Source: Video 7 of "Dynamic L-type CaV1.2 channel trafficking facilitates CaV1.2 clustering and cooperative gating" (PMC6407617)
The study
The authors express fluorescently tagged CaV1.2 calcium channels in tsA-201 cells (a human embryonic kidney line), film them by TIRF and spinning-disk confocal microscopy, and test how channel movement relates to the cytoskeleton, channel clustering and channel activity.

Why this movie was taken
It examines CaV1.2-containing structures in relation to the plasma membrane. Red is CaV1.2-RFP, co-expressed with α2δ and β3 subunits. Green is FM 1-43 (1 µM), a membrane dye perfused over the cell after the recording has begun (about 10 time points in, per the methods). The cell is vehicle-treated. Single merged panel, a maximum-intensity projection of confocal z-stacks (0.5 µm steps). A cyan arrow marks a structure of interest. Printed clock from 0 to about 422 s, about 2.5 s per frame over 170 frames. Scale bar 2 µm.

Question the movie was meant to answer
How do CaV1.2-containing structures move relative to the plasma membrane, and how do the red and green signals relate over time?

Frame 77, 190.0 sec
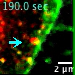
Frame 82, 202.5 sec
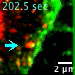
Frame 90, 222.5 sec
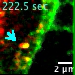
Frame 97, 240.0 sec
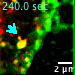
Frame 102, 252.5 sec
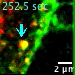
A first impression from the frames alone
FM 1-43 on the body rises in a late, local step and leaves the membrane with it. Seen: at 192.5 s the body shows only weak to moderate FM despite about 100 s at the edge. A compact FM-rich spot stands out on its outer side by 197.5-205 s, FM covers the outer two-thirds by 222.5 s, and it is saturated at 227.5 s when a gap separates body and edge. Nearby membrane does not brighten in the same step. Inference: dye came in a discrete event, such as capture of an endocytic vesicle, compound endocytosis at the docking site, or a short-lived pore, rather than by steady equilibration. Rotation and projection could mimic part of the step, but overlap away from the edge is harder to explain that way.

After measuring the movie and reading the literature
Channel-carrying body keeps gaining dye while leaving the edge
In one of one cell-edge bodies followed in detail, a calcium-channel-carrying body went on gaining surface dye, starting on one side, while it moved away from the cell edge, but the gain was gradual rather than one sudden step and its cause was not tested.

Two things count against the finding as written. The dye gain is not one step: in the unclipped copy of this recording a straight line fits frames 80-105 better than any single jump. And it did not repeat: the one independent movie tracked, Video 16, shows a slow rise at the edge. What remains is one body in one cell.

That CaV1.2-bearing body, about 1.1 µm across, reaches the dyed edge near 87 s carrying no green. At the edge, body and membrane overlap, so total green there is unreliable. A bright outer spot is present from about 157 s. At 192-197 s the body shifts inward and a compact green cap comes clear of the edge with it. The inner half stays dim until about 215 s, then rises from 35 to 71, 119 and 163 as the body moves off. Total dye about doubles beside an edge of constant brightness. Among 34 other dyed puncta over the same frames, 31 changed less and 3 changed more, so it is not a display change, and not unique. The centroid offset between colours is partly mis-registration and no larger than in ordinary loading puncta.

The best reading is ordinary delivery of dye by several small endocytic vesicles, about even odds. A dye in membrane continuous with the surface should cover so small a body in seconds (inference), yet filling continues after separation. A yellow satellite appears to join at 227-235 s, though signal conservation could not be shown. In the same cell 13 of 18 newly dyed tracks gained dye without bright edge around them (not checked by eye). The cell-wide wave comes before this body's main rise, so timing support is loose. An unresolved cluster is nearly as hard to exclude in a projection with clipped red. Green bridges to the edge at f76-77 and f86-87 keep a pore or tubule possible. Capture, fusion and pore opening are all untested.

The source paper prints this same body in Fig. 2A, cap and satellite included, describes ready uptake from the surface, and plots a jump on arrival (Fig. 2B), measured inside the red outline where edge overlap counts. Fig. 5 shows fusion of red structures without FM; Fig. S7 could not be displayed. Fusion of incoming vesicles with existing endosomes is known (PMC7194439), as is CaV1.2 recycling (PMC6135870). New is only the late, inner-half-last filling of this one body.

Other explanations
1) Unresolved cluster, or FM-positive vesicles at another depth travelling with or rotating round the body (0.28). For: max projection, clipped red, fluctuating sums (7497-9805 between consecutive frames), offset within the ordinary range. Against: overlap persists for over 50 frames and through the inward trip.

2) Contact with the surface by pore or tubule, then pinching off (the paper's reading; 0.17). For: green bridges to the edge at f76-77 and f86-87; slow rise at the edge in Video 16; hot spot at the edge from f64. Against: inner half stays dim through contact and FM rises after separation.

3) Imaging artefact: sequential colours, mis-registration, clipping (0.05). Part of the offset is artefact, but FM roughly doubles in the unclipped copy too, 1.95-fold.

Steady equilibration with the edge while lingering is disfavoured by the dim inner half. The extra hint, f54 off the edge with mean green 27, is 1 frame of a body moving 4-5 px per frame.

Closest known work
Nearest opened: PMC6407617 (source; passages): same body, uptake and departure printed; it places uptake at arrival, directly from the surface.

PMC7194439 (opened, passages): incoming EGF/EGFR vesicles fuse with pre-existing EEA1 endosomes into hybrids with separate domains. Same kind of process; other cargo, cells and markers, with actual two-marker evidence that is lacking here.

PMC6135870 (opened, passages): CaV1.2 internalised in HL-1 cells, time constant 7.5 min, to Rab11a recycling; no FM, no single-body step.

PMC9359993 (abstract only): Rab5 vesicles kiss-and-run with sorting endosomes.

Left as new: only the detail that in this one body FM goes on rising, inner half last, after it leaves the edge.

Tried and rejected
- Single step: rejected; line preferred (BIC 353.6 v 361.4); hot spot from about f64.
- Off-centre centroid as special: rejected; within the range of 18 loading puncta.
- Cell-wide brightening or gain change: 31 of 34 control tracks changed less; edge flat.
- Bleed-through, repeated frames, clipping: not the cause.
- Signal conservation at the satellite merger: too noisy.
- Independent repeat: 0 of 1.
- Fig. S7 image: not available.

